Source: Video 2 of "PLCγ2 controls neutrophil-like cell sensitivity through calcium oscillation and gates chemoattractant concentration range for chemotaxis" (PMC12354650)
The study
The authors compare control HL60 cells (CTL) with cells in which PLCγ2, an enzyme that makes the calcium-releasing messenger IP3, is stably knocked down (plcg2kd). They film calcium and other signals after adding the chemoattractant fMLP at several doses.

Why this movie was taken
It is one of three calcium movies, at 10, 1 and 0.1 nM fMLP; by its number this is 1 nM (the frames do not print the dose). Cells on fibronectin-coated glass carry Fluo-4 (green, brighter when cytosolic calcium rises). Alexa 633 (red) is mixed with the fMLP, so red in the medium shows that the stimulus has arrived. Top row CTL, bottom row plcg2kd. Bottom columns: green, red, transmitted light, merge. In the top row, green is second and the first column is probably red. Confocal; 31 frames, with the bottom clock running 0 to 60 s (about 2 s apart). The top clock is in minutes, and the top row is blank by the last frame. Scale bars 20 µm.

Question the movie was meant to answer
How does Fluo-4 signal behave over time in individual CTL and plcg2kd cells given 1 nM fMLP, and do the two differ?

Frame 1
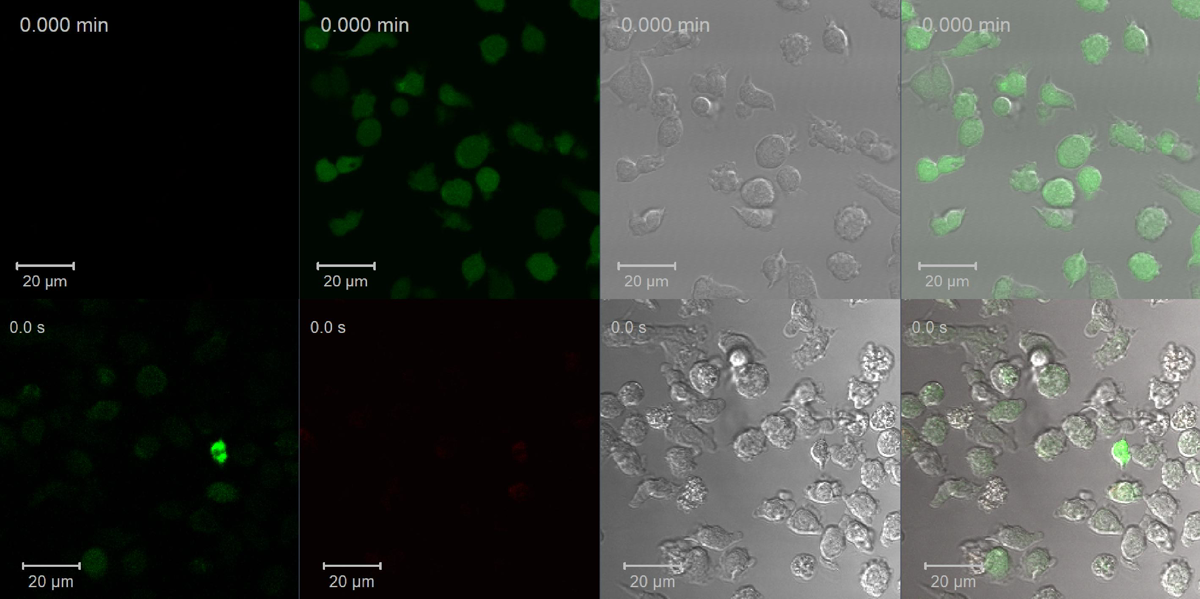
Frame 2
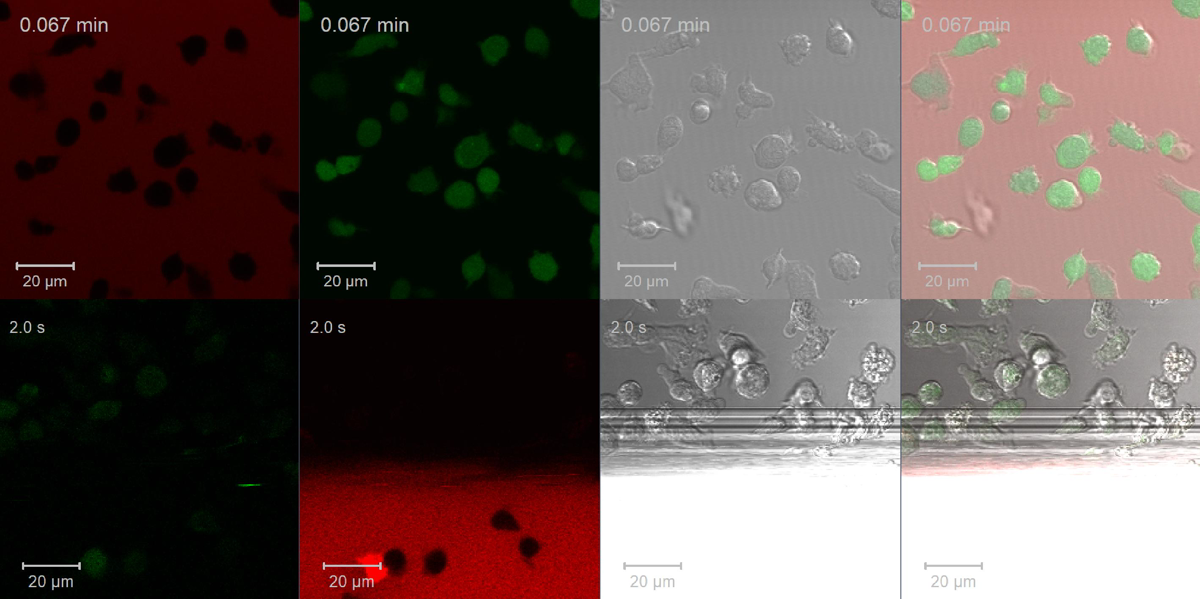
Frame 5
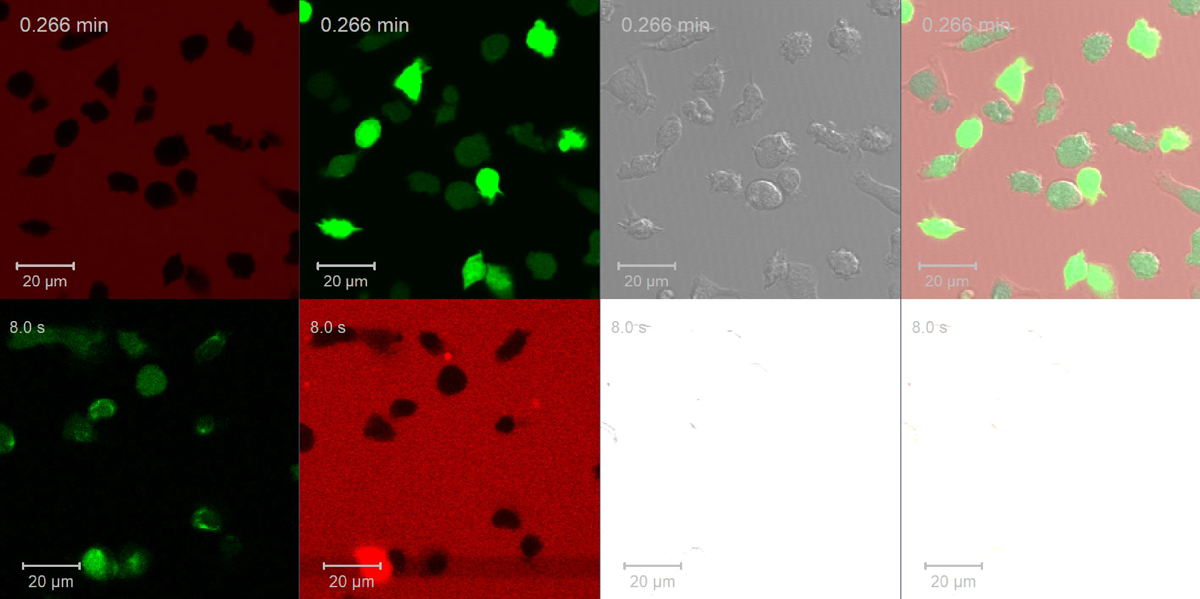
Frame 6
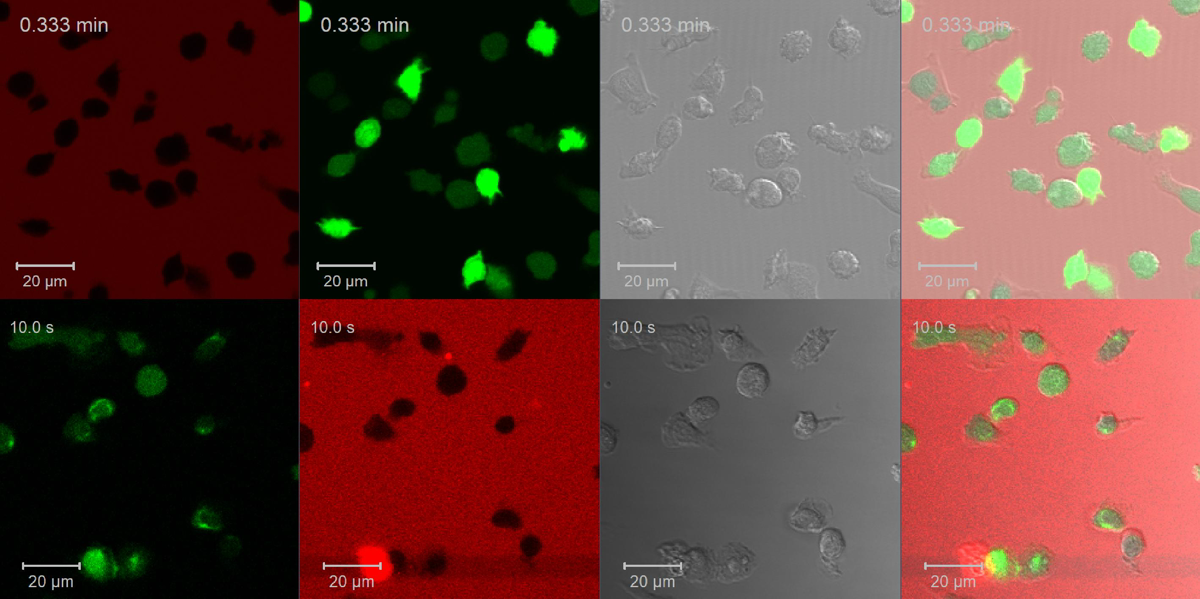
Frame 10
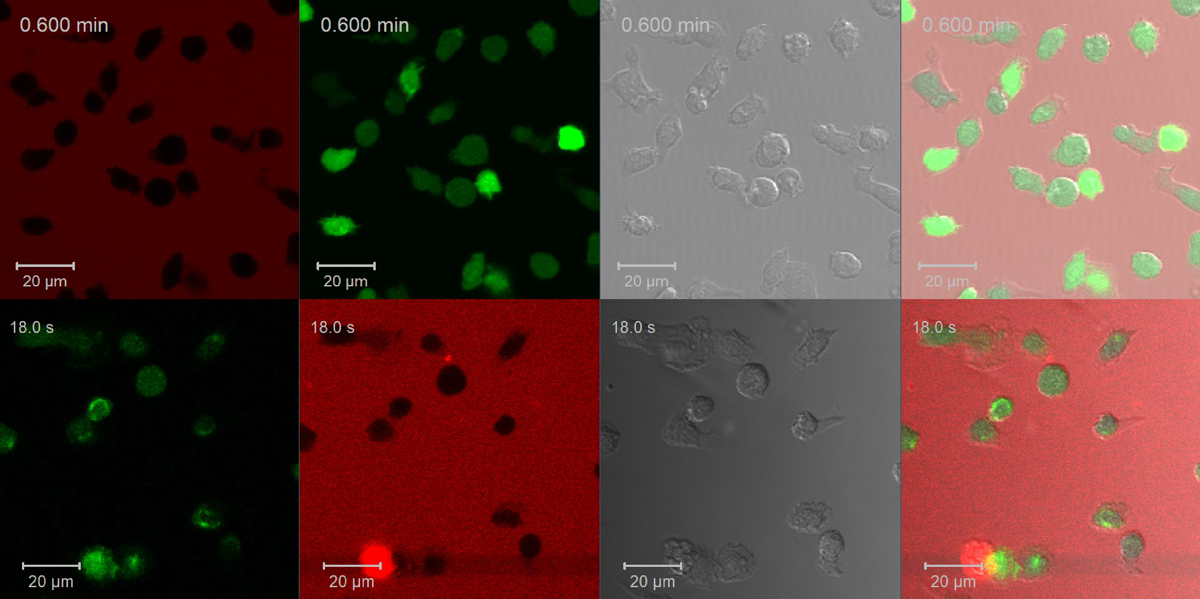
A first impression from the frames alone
Knockdown cells raise calcium almost in step, within about 2-3 s of dye contact. Seen: the four cells already outlined by Alexa 633 at 2 s keep resting Fluo-4, and nearly every remaining cell is bright by 4 s. The dye front caught mid-scan gives an unusually tight arrival time. Known: latency usually shortens and synchrony increases as agonist dose rises. Inference: so short a lag is not what a lost IP3 source at 1 nM predicts. PLCβ or residual PLCγ2 may suffice, the dose may be higher than 1 nM, or flow may contribute.

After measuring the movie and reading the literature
Fast "1 nM" calcium rise is 10 nM footage
In one field, all 12 measured knockdown cells brighten between two frames just after the stimulus arrives, but that row of the "1 nM" movie is the same recording shown as 10 nM in the paper's other movie and figures, so the speed is no surprise for a low dose.

What cannot be tested comes first: the paper has no vehicle addition, no fast imaging and no second knockdown field at this dose among the movies I opened. Cause and mechanism are therefore inferred.

The first reader saw knockdown cells light up together just after the stimulus arrived and thought this too quick for 1 nM fMLP. The timing is real. In this one field, 12 of 12 hand-marked cells are unchanged in frames 1 and 2 and brighter in frame 3; automatic segmentation gives 11 of 12, or 9 of 11 with a stricter threshold. Four of 4 cells already in dye at frame 2 are still at rest; one of these then rises only weakly. If scanning fills the 2 s interval, latency is roughly 0.4 to 2.6 s.

The dose is the problem. This row is the same recording as the knockdown row of the 10 nM movie: 31 of 31 frames match in green and in red, against controls of 0.34-0.35 and 0.18. Figure 1A presents it as 10 nM, rotated; Figure 1C shows another field for 1 nM. The brightest cell tracks trace 3 of Fig. S1B, 10 nM. The likely reason is a mistake in assembling Video S2. That 10 nM is the true dose rests on the paper's own labels. The reader's alternative, 'the dose may be higher than 1 nM', was right.

The paper's separate 1 nM knockdown data are slower: about 13 of 14 cells are at rest at 4 s, and most have risen at 8 s. This is only part of the refutation asked for. One cell is up by 4 s, most of the others still rise within one sampling interval, and lag from local dye arrival is unknown.

Flow is less likely but not excluded. After the same kind of addition at 0.1 nM, 1 of 19 knockdown cells rises by 10 or more counts at frame 3, but 4 of 19 do by frames 4-6, which counts against a purely 10 nM-specific rise. It is not the near-complete single-frame step seen here.

The authors credit the knockdown response to PLCβ2/β3, and Figure 7 has PLCβ initiate and PLCγ2 sustain calcium. Neither PLCβ nor the remaining 10% PLCγ2 was blocked, so the source is untested. Control cells at 10 nM start in the same frame in 9 of 13.

The biology is ordinary and already plotted. The practical result is that Video S2 should not be used to compare the two lines at 1 nM; Figures 1C, 1D and S1 hold separate 1 nM data, so the paper's conclusion is not overturned by this.

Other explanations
1. Truly fast knockdown response at 1 nM: 0.04. For: the S2 label. Against: identity with the 10 nM movie; in Fig. S1B 1 nM, about 13 of 14 kd cells are at rest at 4 s and most rise at 8 s (by eye); Fig. 1D kd mean is still near rest at 4 s and about 600 at 8 s. For it in part: 1 of those 14 is already high at 4 s, and most of the others still rise together within one 4 s interval. So the real 1 nM data are not widely scattered, and their lag from local dye arrival cannot be measured.
2. Flow or mechanical stimulation: 0.05 as main cause. For: many cells are swept off; no vehicle control; in Video S3 kd 4 of 19 cells rise by 10 or more counts in frames 4-6, and some fall again by frame 12. Against: 1 of 19 at frame 3 there, versus 11 of 12 here; Fig. 1F and S1B show 0.1 nM kd near 40-60 with two or three small transients. Doses, fields and perhaps display scales differ, so a share for flow is not excluded.
3. Focus shift, bleed-through or stray light: 0.02 as main cause. Against: cells in dye at frame 2 are unchanged in green; green background flat; cells decay individually (D 74 to 10, I 64 to 7, K 193 to 37). DIC cannot check focus in frames 3-5 because it is white.
4. Remaining 10% PLCγ2 as main source: 0.2. Cannot be tested from these movies.

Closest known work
PMC12354650 (source; opened) is the nearest: same recording, same cells, plotted as 10 nM, same mechanism proposed. Left as new: only the lag bound from the mid-scan dye front, and the video mix-up, which is a correction and not biology.
PMC4641950 (opened by keyword): review of PLC/PKC/PKD in neutrophil chemotaxis; same pathway, no latency data in the passages read.
PMC11372221 (opening only, a check, not opened): Gβγ-driven PLCβ2/3 calcium release in other cells.
The PLCβ2/β3 double knockout (source ref. 2) and the earlier study of this knockdown line (ref. 20) were not opened; known here only as the source describes them. Searches for fMLP latency against dose gave no usable paper, so 'latency shortens with dose' is general knowledge here.

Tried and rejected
CTL at 1 nM by automatic segmentation: 14 of 22 regions never crossed threshold though bright responders are obvious by eye, so the measurement failed its positive control and is not used. Video S3 kd: my first reading, 'no step', was too strong. 9 of 19 crossed a low relative threshold (median peak ratio 3.4); most sit on baselines near 2 counts, but in raw counts 4 of 19 still rise by 10 or more. DIC identity test: control r 0.93, so weak. Rejected: travelling dye wave, saturation, background step, replacement of cells.

